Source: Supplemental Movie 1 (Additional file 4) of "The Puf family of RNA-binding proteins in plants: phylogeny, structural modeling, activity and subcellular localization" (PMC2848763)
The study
The authors catalogue the Puf (Pumilio-type) RNA-binding proteins of Arabidopsis and rice, model their RNA-binding domains, test RNA binding in vitro, and express several Arabidopsis members as fluorescent fusions in onion or fava bean epidermal cells to see where they reside.

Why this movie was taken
It is part of the basic description of where these proteins are in living cells. An onion epidermal cell transiently expresses AtPum18 fused to red fluorescent protein (35S promoter, DNA delivered by particle bombardment, incubated overnight). Brightness, shown in grey, reports the fusion protein. No drug is mentioned for this movie. Single panel, epifluorescence, 4 frames per second, displayed in real time; 80 frames, so about 20 s if every frame was kept. No clock or scale bar is visible. The caption identifies the intensely bright structure at the top as the nucleus.

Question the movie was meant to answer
How is AtPum18-RFP distributed in the cell outside the nucleus, and does that distribution change over seconds, and if so, how?

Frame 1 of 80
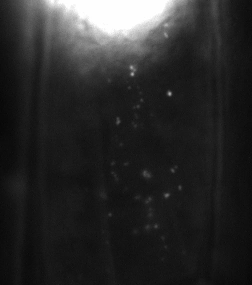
An onion epidermal cell is mostly one large vacuole, which presses the cytoplasm into a thin layer under the wall and into strands that cross or skirt the vacuole. In such cells, myosin motors moving along actin bundles drive organelles and drag the surrounding cytosol, so particles can travel several micrometres per second. Puf proteins elsewhere bind sequences in mRNA 3' untranslated regions and generally lower translation or stability of those messages, so AtPum18 may sit in RNA-protein particles that ride this system. The movie asks where AtPum18-RFP lies outside the nucleus and whether it moves within seconds.

At the start, the fusion protein is strongly concentrated at the nucleus, which saturates the camera; its out-of-focus glare hides any true perinuclear cytoplasmic pool. Farther away, AtPum18-RFP is gathered into dozens of separate puncta of unequal brightness, some paired or clustered, over a weak diffuse signal. Several faint puncta form loose files running away from the nucleus along the cell's length, which suggests that they lie in cytoplasmic strands or along cytoskeletal tracks. The puncta could be RNA granules, organelle-associated protein or aggregates from 35S-driven overexpression; no second marker distinguishes these, and one frame cannot show motion.

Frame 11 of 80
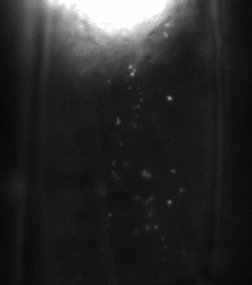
A few AtPum18-RFP puncta are being carried through the cytoplasm while most stay put, and the traffic already runs both ways. On one flank, the bright solitary punctum below the nucleus and another farther down slide away from the nucleus within about 2.5 s. Between them, a faint punctum leaves its brighter partner and moves faster in the same direction, ending beside or over the next one; this need not be fusion. On the opposite side, two faint puncta move toward the nucleus along a faint lengthwise band of diffuse signal, probably a cytoplasmic strand; one fades from view partway. A larger, out-of-focus body ahead of them creeps the same way. The trio near the nucleus and the loose files barely shift, so drift of the specimen cannot explain the movement.

Opposite directions in separate lanes, with unequal speeds, probably reflect actomyosin-driven streaming, by direct transport or drag in moving cytosol. The stationary puncta may be tethered or in quiet cortical cytoplasm, so lying in a file does not mean moving along a track. Beside the nucleus, the signal becomes mottled with small dark spots, perhaps unlabelled organelles entering a strand. AtPum18-RFP stays nuclear and punctate, with no clear exchange with the nucleus.

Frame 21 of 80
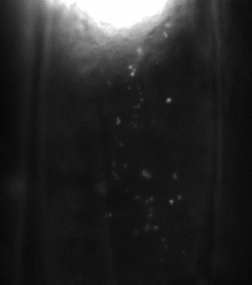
A larger, blurred body of AtPum18-RFP comes out of the glare around the nucleus and travels outward toward the stationary trio, quickly at first and then at a creep. It follows a faint band of diffuse signal, probably a cytoplasmic strand leading away from the perinuclear region. It could be a cluster of particles or a thicker lump of cytoplasm carried by streaming. Because the glare hides where it started, its appearance is not evidence of nuclear export.

Along the flank, the faint fast punctum passes its neighbour and travels on beyond it, fading as it probably leaves focus, so the two did not fuse. The neighbour starts to slide outward just as it is passed, which suggests a local patch of moving cytosol or a shared track. Yet the bright punctum close by, carried until now, stops. The one nearer the nucleus hardly moves until late, then speeds up, and the solitary punctum only creeps. On the opposite side, the faint inbound punctum comes up against a bright fixed one. Such starts and stops fit patchy flow or intermittent attachment to actomyosin tracks. The trio and most of the files remain fixed, so mobile and anchored puncta sit close together, with no general dispersal into the diffuse pool.

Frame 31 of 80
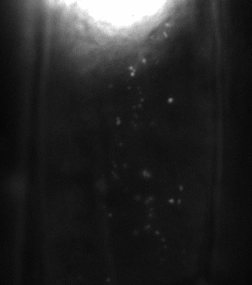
AtPum18-RFP traffic continues in both directions. On the flank where puncta have been leaving the nucleus, one keeps travelling outward and closes on a slower punctum ahead, whose bright neighbour stays put. Farther along, another leaves its partner and heads for the next file. On the opposite side, the faint inbound punctum moves past the bright fixed one it had come up against and goes on toward the nucleus, so the two only looked like a pair. A new, brighter punctum enters at the far edge of the view and creeps the same way. Opposing movements on separate paths fit actomyosin streaming through different strands or cortical lanes, and argue further against specimen drift.

The blurred body near the nucleus passes beside the fixed trio and sharpens into a compact punctum. It was therefore probably a particle above or below focus, rather than a lump of cytoplasm, riding a strand that slopes through the cell's depth. It has crept until now and begins to quicken. The solitary punctum has nearly stalled, and most of the files still hold their places.

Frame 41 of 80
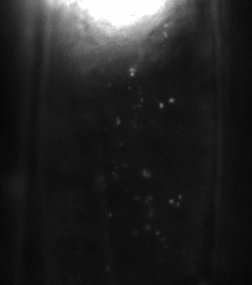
The AtPum18-RFP punctum that came from beside the nucleus slides slowly past the trio, then accelerates to about seven times its earlier creep and crosses to the flank where the solitary punctum has stalled. Its path is nearly straight, so it has changed speed more than direction. At its fastest it is drawn into a streak, which is motion blur within the exposure rather than a change of shape; it is compact again as it slows on arrival. Puncta on both sides stay put, so any flow must be confined to a narrow lane. Slow release followed by a fast run fits myosin-driven movement on an actin bundle, or entry into a faster-moving strand; without an actin marker in this cell these cannot be separated.

While the particle goes by, the trio is not perfectly rigid: its upper members shift slightly toward the lowest one and stay there, as tethered particles might in locally disturbed cytoplasm. Farther down the flank, two puncta creep away from the nucleus beside a bright stationary neighbour. On the opposite side, the newcomer speeds up toward the nucleus late in the interval. Most of the files hold still; nuclear glare and puncta are slowly dimming, probably by bleaching.

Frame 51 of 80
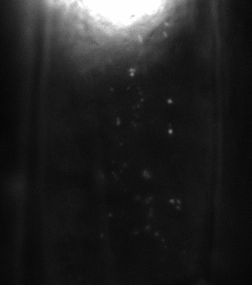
AtPum18-RFP particles are using the same route out of the perinuclear region again, while inbound transport on the opposite side makes its fastest run so far. A second bright punctum emerges from the nuclear glare late in the interval, moves slowly at first, then accelerates along the faint band its predecessor followed. That suggests a persistent strand or actin-bundle lane, though its origin within the glare remains hidden, so nuclear export cannot be inferred.

The predecessor, probably the inner of the two flank puncta, did not stop on arrival: it continues along nearly the same line away from the nucleus at less than half its top speed, while the solitary punctum beside it only creeps. Neighbours this close moving so differently argue against uniform bulk flow, and favour selective attachment or separate layers of cytoplasm. Across the cell, the inbound punctum surges toward the nucleus, shifting a little toward the side wall, then falls to about half its peak speed. The outbound flank does not surge with it, so the two lanes are driven independently. Farther down that flank, two puncta still creep past their anchored partner. The fusion protein stays punctate while it is carried; the trio and most files hold still.

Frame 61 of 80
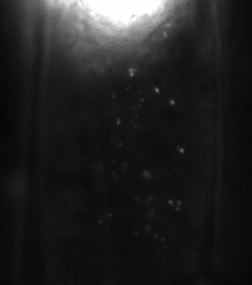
A second AtPum18-RFP punctum now repeats its predecessor's route, keeping to nearly the same line, so the lane is real and lasts for seconds. Its timing along the lane differs. It runs fast through the stretch before the trio where the predecessor had crept, hesitates for about half a second just beyond the trio, then speeds up again through the part where the predecessor was also fast. Because the two slow down in different places, a fixed obstacle such as a strand junction is not supported. Intermittent attachment of each particle to its track, or surges of flow that come and go in the lane, fit better; because the punctum sharpens as it passes the trio, movement in depth may add to the apparent changes of speed.

The predecessor keeps moving away from the nucleus, its path now slanting more toward the cell's side, and slows at the end. On the opposite side, the inbound punctum still heads for the nucleus. Nearer the nucleus, a faint one that has been creeping outward moves faster, so even this side carries traffic both ways. The trio and most of the files hold still, and the moving puncta show no sign of dissolving into the diffuse pool.

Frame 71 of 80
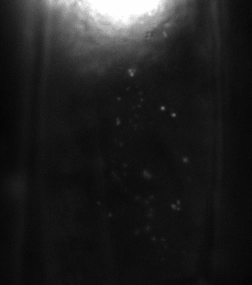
AtPum18-RFP particles on the outbound flank pause and are released almost together. The second punctum halts inboard of the solitary punctum for about a second, then jumps away from the nucleus, briefly elongated by motion blur, and closes part of the gap. The solitary punctum, which had only crept, picks up speed, and the two then travel at nearly the same rate, keeping a constant spacing. The predecessor ahead also pauses early and resumes, but slows again by the end, dimming as it probably leaves focus. Farther down, the bright member of a small cluster, anchored since the opening seconds, also begins to slide outward. This shared timing favours drag by a patch of streaming cytosol or a common actin-bundle lane, and tempers the earlier argument for selective attachment. It is local: the opposite side's inbound punctum keeps moving toward the nucleus throughout and passes a fixed neighbour.

The faint punctum nearer the nucleus drifts mostly sideways, then stops. Dark-and-bright specks appearing against the perinuclear glare are probably unlabelled, refractile organelles. The trio and most files stay anchored, and the carried puncta remain discrete.

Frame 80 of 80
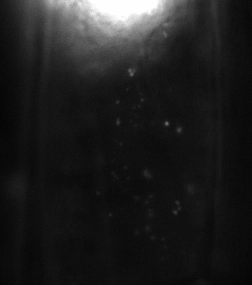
AtPum18-RFP particles on the outbound flank surge together at the end of the movie, after a stretch in which they do not agree. In mid-interval the second punctum slows, the solitary punctum ahead of it keeps an even pace, and the predecessor speeds up. Only in about the last second do all three accelerate away from the nucleus, and farther down the bright member of a small cluster slides outward past its two neighbours. The shared surges still fit drag by a moving sheet of cytosol, probably actomyosin-driven. The disagreement between them shows that one uniform sheet is not enough; separate layers, or motors attaching to a common bundle at different moments, would account for it. The predecessor dims as it broadens, which fits leaving the focal plane along a sloping path rather than dissolving; the solitary punctum begins to blur on the same slant.

Across the cell, the inbound punctum still travels toward the nucleus, and the trio and most files hold. So over about 20 s, AtPum18-RFP stays nuclear and punctate: a minority of puncta stream in both directions, with stops and starts, among anchored ones. Whether they are RNA granules, and whether any left the nucleus, remains untested here.

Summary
AtPum18-RFP occupies a strong nuclear pool, a weak diffuse signal and many discrete cytoplasmic puncta, some moving and most anchored. Traffic runs both ways from the start: on one flank a few puncta travel away from the nucleus, while on the opposite side faint puncta and an out-of-focus body move toward it. At about 4 s a particle emerges from the perinuclear glare; by 10 s it has run past the trio to the flank, then continues outward. A second follows the same line from about 11.5 s. A brighter inbound punctum enters at about 5.5 s, makes its fastest run at 10–11 s and keeps going to the end. At about 15–16 s neighbouring outbound puncta pause and are released together, and they surge together again in the last second.

This two-way, stop-and-start traffic fits actomyosin-driven streaming, in which myosins pull organelles along actin and drag cytosol. Most files hold still, so specimen drift is excluded. Diffuse signal and anchored puncta each fade by about a third while the saturated nuclear area shrinks, as bleaching would produce; this does not show export.

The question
Outside the nucleus, AtPum18-RFP is mainly in discrete puncta, single or clustered, over a weak diffuse signal (frame 1). Their arrangement changes within seconds because a minority move, in both directions and at uneven speeds, while most remain anchored. Frames 21 and 41 show the first perinuclear particle crossing to the flank; frames 41, 61 and 80 show it continuing outward while another punctum approaches the nucleus. The study's companion movie of latrunculin B-treated AtPum18 particles supplies the actin test: puncta there only jitter in place, and none makes a sustained run. It is a different cell without a scale bar, but it supports actin-dependent movement. What remains open is how force reaches the puncta. Saturation hides the perinuclear pool, and 35S overexpression may create puncta.

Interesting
Mobile and anchored puncta coexist within short distances throughout. They may differ in tethering, or lie in different cytoplasmic layers. I am confident of the difference, not its cause. In the latrunculin movie puncta jitter more than most anchored ones do here, so actin may also help hold them still; this is tentative, because magnification may differ. Imaging in three dimensions with actin, ER and P-body markers would test it.

Two particles took nearly the same straight line from the perinuclear region, but slowed at different points along it. I am confident of the shared lane; the pauses look like properties of the moment or the particle rather than of a fixed junction. Longer tracking with labelled actin would show whether this holds.

Neighbouring outbound puncta were released together at about 16 s and surged together at the end, yet disagreed in between, while the inbound lane kept its own timing. This suggests local drag combined with individual attachment; confidence is low to moderate. Both routes have precedents: inert protein bodies in tobacco cells move at speeds like those of organelles (PMC4591342), and plant P-bodies bind myosin XI through DCP1 (PMC8153422). Co-imaging inert bodies in the same lane would separate them: simultaneous speeding up would favour flow, independent runs direct motor attachment.

